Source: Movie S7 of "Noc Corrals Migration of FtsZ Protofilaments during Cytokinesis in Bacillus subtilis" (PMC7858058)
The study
The authors grow the rod-shaped bacterium Bacillus subtilis in a microfluidic device whose narrow channels hold cells end to end in lines, and use time-lapse fluorescence microscopy to follow the cell division protein FtsZ in cells with and without Noc, a protein that binds DNA and membrane. FtsZ forms the Z-ring, which recruits the division machinery.

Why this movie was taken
It tests the effect of extra ZapA, a protein that bundles FtsZ protofilaments, in cells lacking Noc. The strain (DK8144) is a noc mutant with an added copy of zapA that is switched on by IPTG, here 0.01 mM. Red (false colour) is constitutively expressed mRFPmars, which fills the cytoplasm and shows the cell bodies. Green (false colour) is mNeongreen-FtsZ, made alongside normal FtsZ. There is one panel, a red and green overlay, with five horizontal lines of cells in view. 100 frames, one every 2 min, over 200 min, at 37°C in LB medium. No clock or scale bar is printed.

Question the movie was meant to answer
In growing noc mutant cells making extra ZapA, where is FtsZ, what form does it take, and how does it behave over time?

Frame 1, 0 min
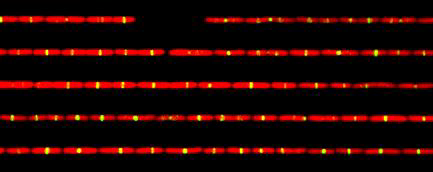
These Bacillus subtilis rods divide by polymerising FtsZ, a tubulin-like GTPase, into short protofilaments that treadmill beneath the membrane. Side-by-side bundling, helped by ZapA, condenses the protofilaments into a Z-ring, which recruits the machinery that builds the septum. From other work, the Min system restrains division near the poles, while Noc, bound to both chromosome and membrane, disfavours Z-rings over the nucleoid. Here Noc is missing and IPTG supplies extra ZapA, so the movie probes whether stronger bundling keeps FtsZ gathered in discrete rings without Noc's spatial restraint.

The population is already at mixed stages of the division cycle. Most cells carry one compact mNeongreen-FtsZ band across the cell, usually near the middle, as expected of a Z-ring seen edge-on. Bright bands are probably mature rings, and those shrunk to a dot may be constricting; fainter ones could be assembling or disassembling. Gaps in cytoplasmic mRFPmars mark finished or nearly finished septa, and most lack strong FtsZ, which suggests that it leaves once division is done. A minority of cells instead hold several weak, scattered foci, so FtsZ is not fully condensed everywhere. A single frame cannot show whether these foci are merging into a ring or dispersing from one.

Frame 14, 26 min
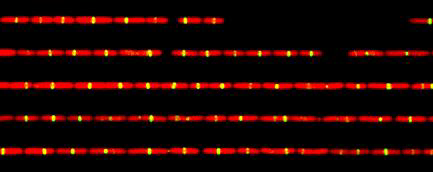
The cells are passing their rings on quickly: FtsZ gathers at midcell, drives a division, and reappears in both daughters within minutes. In the fourth line, the end cell carried a strong band at 12 min. By 18 min an mRFPmars gap had replaced it, and each daughter had only weak FtsZ near its middle. One daughter's weak signal then built into a bright ring by 26 min. The dot-like FtsZ in the end cell of the top line likewise gave way to two daughters with their own bands, and this pair had parted from the chain by 26 min. These lineages suggest that a weak or scattered pattern can mark ring assembly just after division. The lengthening of these end cells suggests a doubling time of about 25 min, so extra ZapA at this dose does not block disassembly or division.

One long fourth-line cell differs: from 6 min FtsZ forms two touching full-width bands near its middle within unbroken mRFPmars. One shrinks to a dot by 20–22 min and is gone at 24 min, as weak FtsZ appears in both halves, while its neighbour stays bright. These look like tandem rings, of which one matured first.

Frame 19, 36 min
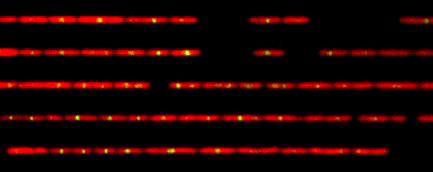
FtsZ now shows an intermediate in being handed on: the ring at a closing septum splits into two assemblies, one for each daughter. In the fifth line, one cell's compact mNeongreen-FtsZ dot became a close pair at 28 min, and the two halves had moved well apart by 30 min. A neighbour's ring gave way to two weaker signals by 32 min, so two rings became four spaced bands. In the third line, a dot at 32 min became a doublet at 34 min and two more widely separated foci by 36 min. This pattern suggests that much FtsZ leaves the septum as polymer, probably by treadmilling toward the new midcells, though two-minute sampling cannot exclude depolymerisation and reassembly.

The fourth-line tandem pair shows that one of two neighbouring rings can divide alone. An mRFPmars gap opens by 28–30 min where the lost member lay, leaving the surviving ring very close to the new pole. Other tandem pairs now appear: two full-width bands in a long third-line cell and in a fifth-line cell by 32 min. Both markers dim and blur at 36 min, probably from defocus, so the weaker bands do not show widespread FtsZ disassembly.

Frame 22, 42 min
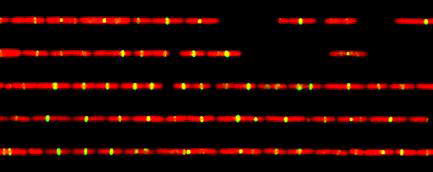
FtsZ is forming two kinds of doublet, so a close pair is not by itself evidence of septal release. In the third line, the long cell's pair of full-width bands, already present at 32 min, returns sharp at 38 min with uninterrupted mRFPmars between its members. Both are still there at 40 min, before the cell leaves view. The fifth-line pair also persists to 42 min, and another fifth-line cell, at the trailing end of its line, sharpens a loose cluster into two adjacent bands by 40 min. These look like tandem rings, perhaps because FtsZ without Noc has more room to assemble near midcell. The fourth-line survivor of such a pair has shrunk to a dot just inside its new pole, so it may be constricting too.

Elsewhere the handover continues: another third-line band scatters by 40 min and regroups as two weak assemblies by 42 min, and a free second-line cell's band shrinks to a dot with foci on both sides, probably FtsZ leaving as constriction proceeds. Established bands persist nearby, and their sharp return at 38 min supports defocus as the cause of the earlier dimming.

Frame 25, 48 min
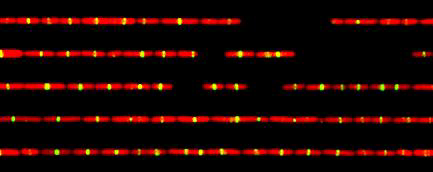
FtsZ is condensing again at the next division sites, and the handover can finish before the septum separates the cytoplasm visibly. In the wide top-line cell, the compact mNeongreen-FtsZ dot at 42 min gave way by 44 min to two bands, one in each half, which then brightened. mRFPmars still shows no clear gap between them, so the septum is probably closed or nearly so but too thin to resolve. The free second-line cell's dot likewise became two bands by 44 min, supporting the earlier release interpretation, and the third line's two weak assemblies separated and sharpened.

The fifth-line tandem pair is resolving one member at a time: one band shrinks to a dot at 44 min and is gone by 46 min, as FtsZ gathers in both halves, while its partner stays bright and full-width. One ring of the pair has probably closed before the other.

The neighbouring second-line pair shows something different: a diffuse patch beside one cell's mature ring gathered into a second assembly by 46–48 min, while the original ring stayed bright. Recruitment of FtsZ to an extra nearby site, rather than septal release, best explains this. Extra ZapA evidently does not keep all FtsZ in one ring.

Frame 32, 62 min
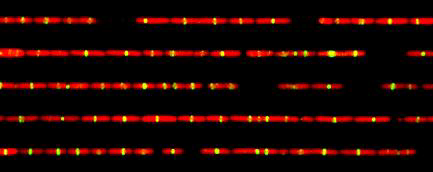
Both rings of a tandem pair can divide, one after the other. In the fourth line, the survivor of the first pair, a dot since about 34 min, vanishes by 54 min and a second mRFPmars gap opens there by 56 min, about 26 min after its partner's. A short compartment is cut off between the two septa. The fifth-line pair is following: a gap lies beside its surviving ring by 52 min, that ring dwindles to a dot, and a second boundary is forming by 62 min.

The extra FtsZ assembly in the free second-line cell outshone the original ring by 52 min. By 56 min that ring had given way to weaker FtsZ nearer the free end, which sharpened into a band by 58–62 min. The old ring may have closed a thin septum or lost subunits to its rival; mRFPmars shows no clear gap to decide this. In the second-line chain's end cell, a ring close to the free pole shrinks to a dot by 58–60 min.

A fourth-line patch beside a band resolved into two bands by 52 min and three by 58 min. The wide top-line cells probably lysed: one vanished by 58 min, and the other's ring became diffuse as its mRFPmars shrank at 60 min. Expulsion from the channel is an alternative.

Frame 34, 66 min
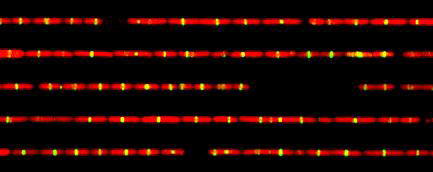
FtsZ is moving from finishing septa to the next division sites in several lineages, and neighbouring bands can be of different generations. In the fifth line, one band of a close pair shrank to a dot by 64 min and was gone by 66 min, while its partner stayed bright and weak FtsZ appeared on the other side. The second line's dot likewise vanished by 64 min as a flanking patch condensed, leaving two sharp bands. These are probably closing septa beside new daughter rings, so some earlier "tandem rings" may have been this.

Handover need not be complete: in the third line, both daughters sharpened bands while a shrinking FtsZ remnant stayed at the septum. The fourth-line trio persists, moving apart roughly as fast as cell growth would carry it.

In the free second-line cell, a faint mRFPmars boundary now favours a thin septum at the old ring site. FtsZ beside it has broadened into patches, so extra ZapA does not always keep it compact.

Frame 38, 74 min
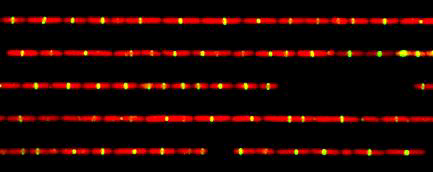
FtsZ is clearing finishing septa and regrouping within minutes, most clearly in the third line. One compact mNeongreen-FtsZ dot loosens into scattered foci by 70 min, then forms two separate assemblies by 72 min, one still patchy now. This supports scattered FtsZ as a brief handover state. The septal remnant noted earlier is barely visible at 68 min and then gone, so extra ZapA delays its removal only slightly, if at all. A faint doublet near the free end instead merged into a single band by 68 min, as expected of a condensing ring.

The fourth-line trio has lost its dot-like outer member by 72 min while the other two persist. That member was probably a closing septum, making three tandem rings less likely, although a ring could have disassembled.

The second-line ring that lay close to a cell end has left a very short compartment there, holding one weak focus and becoming marked off by mRFPmars. This is probably a minicell, cut off by division beside the pole.

In the free second-line cell, the broad patches resolve into a very bright assembly and a separate band by 70 min. Neighbouring cells have dimmer mRFPmars, yet their bands keep moving apart, so continued growth argues against lysis.

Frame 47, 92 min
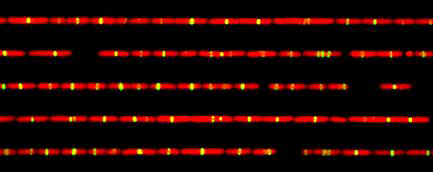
FtsZ is now splitting one condensed ring into several neighbouring assemblies, alongside normal handover. In a second-line cell, a single mNeongreen-FtsZ band at 76 min becomes a tight cluster by 84 min and at least three adjacent bands by 92 min. The mRFPmars is unbroken across them, so tandem rings or a tight helix fit better than septal release. Extra ZapA probably bundles each assembly without coalescing them. The short compartment farther along this line is by 84 min a round, separate body without an FtsZ band, as expected of a minicell.

A ring can also be lost without division. In a long top-line cell, a bright full-width ring at 78 min frays on one side from 80 min and is only loose foci by 90–92 min. No gap or daughter rings appear, and the cell keeps lengthening.

In the third line, a closing septum releases FtsZ unevenly: at 84 min a focus lies in one daughter while the septal dot remains, and both daughters have weak bands by 86 min, parted by an mRFPmars gap at 88 min.

The two survivors of the fourth-line trio persist, spreading with growth, at roughly the middle and quarter of a long cell. No gap separates them, suggesting delayed division, though a thin septum could be hidden.

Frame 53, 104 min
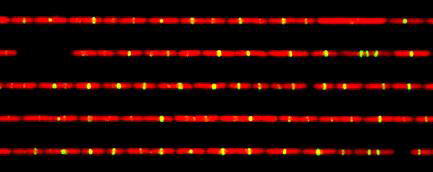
FtsZ leaves closing septa unevenly, so one daughter often rebuilds its ring before its sister. The free third-line cell's compact mNeongreen-FtsZ ring loosens by 94 min and one half holds a band by 96 min. A mRFPmars gap follows at 98 min, yet the other daughter has only a weak band by 102 min. Near the end of the fourth line, a dot likewise fades after 100 min while an assembly on one side strengthens into a bright ring by 104 min.

The fourth-line trio's two survivors, now dots, disperse into loose foci by 96 min as two bands sharpen beside them. This favours late-closing septa over lasting tandem rings, revising the earlier emphasis, though no mRFPmars gap appears before they leave view.

The second-line triplet behaves differently: all three bands sharpen and persist, spreading slowly with growth. A fifth-line cluster similarly resolves into two persistent bands. Extra ZapA probably stabilises such neighbours without merging them. The triplet cell's mRFPmars dims, but its continued spreading argues against outright lysis.

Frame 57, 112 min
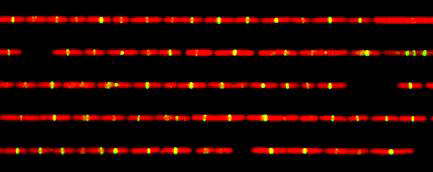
FtsZ is again leaving closing septa as loose foci that condense in the daughters within minutes. In the fifth line, one mNeongreen-FtsZ dot scatters by 108 min and forms two spaced bands by 110 min. Sharing remains uneven elsewhere: a fourth-line ring gives way to a loose patch at 108 min, and the patch then condenses brightly in one half while the other half stays weak. Farther along that line, faint foci sharpen into full-width bands by 112 min, as expected of assembling rings.

The second-line triplet persists, spreading at about the rate of cell growth, with no mRFPmars gap visible. The neighbouring cell's single ring broadens by 108 min into a bright band with a side patch, so extra ZapA still allows FtsZ to spread into adjacent assemblies.

The long top-line cell that lost its bright ring around 90 min has not rebuilt one. It holds only faint foci, remains undivided, and has slowed: it lengthens by only about a tenth between 98 and 110 min, far less than its neighbours. Because a full ring was present before, it can assemble FtsZ; falling FtsZ supply, damage or poor growth could explain the loss.

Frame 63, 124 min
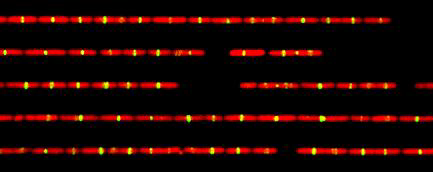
FtsZ is being handed from closing septa while still partly held there, so the two daughters start their rings at different times. In a second-line cell, one mNeongreen-FtsZ ring shrinks to a dot as a band appears in one half by 120 min; the other half holds only a looser patch now, with the dot still between them. In the third line, another ring has become a dot flanked by weaker assemblies, and a neighbouring dot scattered within two minutes.

Ring assembly also continues. The wide second-line cell holds only weak foci until 120 min, then condenses a bright ring by 122–124 min, so faint FtsZ need not mean failed division.

The second-line ring with a side patch becomes two assemblies by 116 min, and the former patch becomes dominant by 118–120 min. Subunits probably exchange between them, although new recruitment could explain this. That cell, the triplet cell and the faint top-line cell then leave view, so their fates remain unknown. A bright fourth-line ring persists throughout.

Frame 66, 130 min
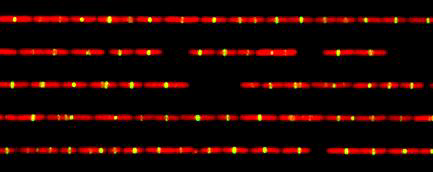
FtsZ is condensing from loose intermediates into daughter rings, and the unequal pairs seen at 124 min are being resolved. In the second line, a set of closely spaced mNeongreen-FtsZ stripes beside a septal dot tightens into one band by 126 min as the dot vanishes, and the other half gains weak FtsZ by 128 min. The stripes may be a short helix collapsing into a ring, although cell movement during imaging could exaggerate them. In the end pair of that line, the septal dot fades and the lagging patch condenses, so the late daughter catches up.

Release can be abrupt: a third-line ring stays bright until 128 min, then by 130 min is a small dot flanked by faint foci. The persistent fourth-line ring also shrinks as one half builds a band first.

The wide second-line cell's new ring dwindles within about six minutes while FtsZ appears in one half. Fast constriction is possible, but without a mRFPmars gap, disassembly is too.

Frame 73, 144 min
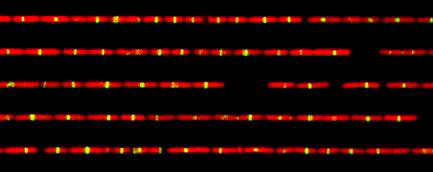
FtsZ is again leaving closing septa and condensing in the daughters at unequal speeds. In the third line, one mNeongreen-FtsZ dot scatters by 134 min and forms two bands by 136 min. One daughter then assembles its ring at the wrong place: by 138 min its band lies just inside the pole away from the new septum, where it stays. Nearer the free end, FtsZ appears in both halves by 136 min while the parent ring is still shrinking; the ring's dot fades by 142 min, when the end half has a bright band and its sister is only patchy. A dot near the end of the second line turns into weak flanking foci between 142 and 144 min.

The wide second-line cell keeps elongating: one half holds its ring from 132 min, and the other gains one only by about 144 min, favouring uneven handover over failed division.

Bundling outcomes still differ. A third-line doublet tightens into one lasting band by 134 min, whereas a second-line end ring broadens into adjacent bands by 142 min.

One top-line cell abruptly loses mRFPmars by 136 min, leaving faint FtsZ signal in place. Lysis is likely, and its neighbours soon close the space.

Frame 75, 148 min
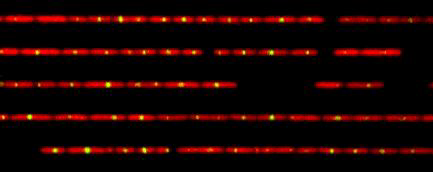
FtsZ is leaving several closing septa at once while some earlier doublets condense into single rings. In the third line, one compact mNeongreen-FtsZ dot is flanked by an assembly on each side by 146 min, and by 148 min the dot is gone and only the two flanking assemblies remain. This resembles partitioning of polymer between daughters, although local reassembly could look the same. Two fifth-line dots scatter into faint foci by 146 min, whereas a fourth-line dot stays bright until then and scatters by 148 min, so these last traces of the ring can disperse within about one frame.

Condensation is similarly quick: doublets in the top and fifth lines each tighten into one band by 146 min, so some adjacent assemblies do coalesce. A fourth-line doublet remains double at 146 min. In the third line, the patchy daughter noted at 144 min gathers its FtsZ not into one ring but into two close assemblies, so a lagging daughter may be seeding a tandem pair. The ring beside a cell pole in that line persists.

Some dimming at 148 min is probably defocus, since both markers weaken and blur.

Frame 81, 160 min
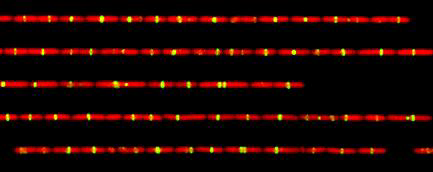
FtsZ is leaving closing septa through an ordered handover: the ring shrinks to a dot while daughter assemblies are already forming. In the third-line end cell, the mNeongreen-FtsZ ring is still bright at 154 min. By 156 min it is a dot beside a new band in the end half. By 160 min the dot is gone and mRFPmars is parted there, while the sister holds only faint FtsZ. A second-line ring is similarly replaced by two daughter assemblies between 152 and 158 min, again brighter on one side.

Doublets have different fates. In the fourth-line pair, one member shrinks to a dot by 160 min while the other stays full-width, as when one of two tandem rings constricts first. Third- and fifth-line pairs persist for about 8–10 min within unbroken mRFPmars, favouring tandem rings; the third-line pair arose in the daughter that lagged at 144 min, so late, patchy assembly may favour doublets. In another third-line cell, a side patch outgrows the original ring, which becomes a dot; this may be subunit competition or one-sided release.

Signal recovery at 150 min confirms that the 148 min dimming was defocus.

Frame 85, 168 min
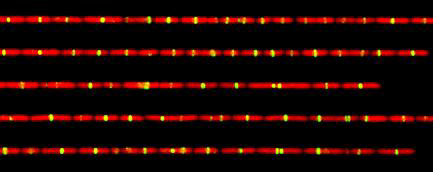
FtsZ in both members of a third-line tandem pair is shrinking, suggesting that neighbouring rings can both constrict. At 160 min the pair was two full-width mNeongreen-FtsZ bands; by 168 min both are dots, drifting apart about as fast as the cell grows. If both septa close, a very small cell would form between them, as happened earlier in the fourth and fifth lines, but no mRFPmars gap is visible yet.

The third-line ring assembled beside a cell pole is also finishing: it is a dot by 164–166 min and only a trace at 168 min, with a faint boundary beside the pole.

Ordinary handover can give unlike daughters. In the fourth line, a septal dot vanishes by 162 min; one daughter then condenses a single band, while her sister's patch sharpens into a doublet by 168 min. In the second line, a ring becomes a dot by 164 min and two weak daughter bands by 168 min.

The third-line dot beside the dominant patch disappears by 162 min, and a later mRFPmars boundary favours one-sided septal release over competition. The surviving assembly tightens, then loosens again by 168 min. The end cell's lagging sister now has a ring.

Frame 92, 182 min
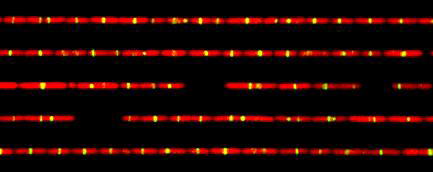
FtsZ is leaving the tandem pairs one site at a time. In the third-line pair, one mNeongreen-FtsZ dot fades first, at 170 min; the other is a weak remnant at 172 min and gone by 174 min, with a bright band on one side and weak foci on the other. That cell then leaves view without a visible gap. In the fifth line, one member of the pair is lost by 174 min, while the other shrinks to a dot that lasts until 178 min, as bands form on both sides. Both rings probably constrict, but not in step.

The third-line ring beside a cell pole has closed: a second mRFPmars boundary separates a very short, FtsZ-free compartment between about 172 and 178 min. This minicell therefore came from a single ring placed close to an existing pole, not from a tandem pair. In other work, the Min system normally prevents such polar division (PMC7078482).

Not all pairs resolve: a fourth-line doublet stays close throughout, and the third-line patch splits by 172 min into neighbours that persist.

Ordinary rings turn over quickly. In two wide third-line cells, loose FtsZ condenses into bright rings; one of these is already a dot with a side patch by 182 min. Chains also separate, probably through autolysins.

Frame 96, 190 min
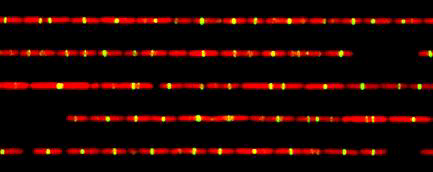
Neighbouring FtsZ assemblies are taking different routes to division. In the fourth line, a loose mNeongreen-FtsZ doublet tightens into one band by 184 min and by 190 min is a dot flanked by weaker assemblies, probably a closing septum supplying both daughters. The closer pair in a nearby wide cell instead sharpens into two full-width bands within unbroken mRFPmars, favouring lasting tandem rings; its brief dimming at 188 min is probably defocus.

In one wide third-line cell, the septal dot vanishes by 186 min while its side patch condenses into a doublet, so uneven handover can itself seed paired rings. Another cell's ring and patch become two sharp, slowly separating bands.

Release is again rapid: the third-line end cell's dot scatters by 186 min, and FtsZ recondenses mainly into one band by 190 min. The very short third-line compartment, cut off by the ring beside the pole, stays FtsZ-free and does not obviously grow, as expected of a minicell, although without a DNA marker its lack of a chromosome is not shown.

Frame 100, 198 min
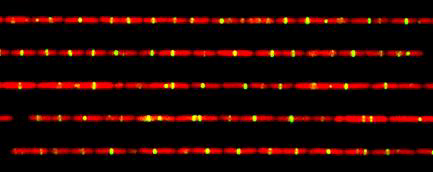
FtsZ is leaving closing septa and rebuilding in daughters within a few minutes, even in wide cells with abundant signal. In one wide third-line cell, a new band appears to one side at 192 min while the mNeongreen-FtsZ ring is still broad and bright. The ring has thinned to a remnant by 196 min and is weaker, but not gone, at 198 min; by then the side band is a bright full-width ring and the other half holds only loose foci. Assembly in a daughter thus begins before the old ring is emptied. A fifth-line ring hands over more evenly, passing from a flanked dot at 192 min to two bands by 194 min. The second-line end ring stays bright until 196 min, then shrinks to a dot beside a new patch on one side.

The third line's two separating bands now look like a septum and an uneven daughter ring: one shrinks away by 198 min as a patch forms beyond it, while its partner stays bright.

The wide fourth-line pair instead persists, drifting apart only slightly within unbroken mRFPmars, still favouring tandem rings. A neighbouring loose patch sharpens into another close doublet, consistent with extra ZapA condensing FtsZ without enforcing a single ring.

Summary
These growing *B. subtilis* cells cycle FtsZ from loose foci to a compact ring, then to a shrinking septal dot, and on to new assemblies in the daughters, with a mass doubling time of roughly 25–30 min. Treadmilling and bundling probably drive condensation, while depolymerisation and polymer release recycle subunits, although two-minute frames do not resolve these processes. In the fifth line a dot split and its halves parted between 28 and 30 min, and comparable handovers recurred until 198 min. Daughter assemblies often started before the old ring was empty (134–142 and 192–198 min), and sharing was often uneven.

Some cells formed neighbouring rings: a second-line ring became three by 92 min and still had three at 112 min. Some doublets merged; in others the members divided one after the other. Rings placed beside a pole cut off very short compartments. One long top-line cell lost its ring without dividing (80–92 min) and then grew slowly. A few cells probably lysed. Dimming at 36 and 148 min was defocus, not FtsZ loss.

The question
In these noc mutant cells making extra ZapA, FtsZ mostly forms discrete, compact bands near midcell or new daughter midcells. It stays dynamic: loose foci condense into rings, rings shrink to dots, and FtsZ reappears in the daughters (28–30, 104–112 and 190–198 min). Companion movies give a rough comparison. About one in eight FtsZ assemblies here extends along the cell by more than 1.25 cell widths, close to wild type (about one in seven), against about two-thirds in the noc mutant without added zapA. Extra ZapA thus appears to restore compact FtsZ without blocking turnover. Restoration is incomplete: close pairs of bright bands make up about 3% of neighbours here, against 0.5% in wild type and 8% in the noc mutant. These movies differ in red marker and magnification, and the same strain without IPTG is not shown, so the size of the effect is approximate. Without a DNA marker, position relative to the nucleoid is unknown.

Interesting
1. Daughters often rebuild rings at different times (120–130 and 154–168 min), and a lagging, patchy daughter formed a tandem pair (142–150 min). Unequal polymer inheritance could set division timing and ring number. I am fairly confident of the asymmetry but not its cause. Lineage tracking with faster imaging, photoconvertible FtsZ and pole-age records would test this, with wild-type cells for comparison.

2. Tandem rings can both divide, in sequence. In the fourth line the gaps opened at about 28–30 and 54–56 min, and in the fifth at about 50–52 and 62–64 min, each cutting off a short compartment. Separately, single rings beside a pole preceded probable minicells in the second line (ring 42–60 min, round body by 84 min) and third line (ring 138–166 min, sealed by about 178 min). Confidence in the septa is moderate to high; that the bodies lack DNA is a guess. Minicells are typical of Min loss (PMC7078482), so extra bundling may partly resist Min. Membrane, DNA and Min labels across ZapA doses, with noc⁺ controls, would test this.

3. A side assembly sometimes overtook the original ring (48–62 and 112–120 min). Rings may compete for subunits, but one-sided septal release is a strong alternative, and a later boundary favoured it in the first case. Confidence in competition is low. FRAP, single-molecule tracking and a membrane dye, across ZapA doses, would separate the two.

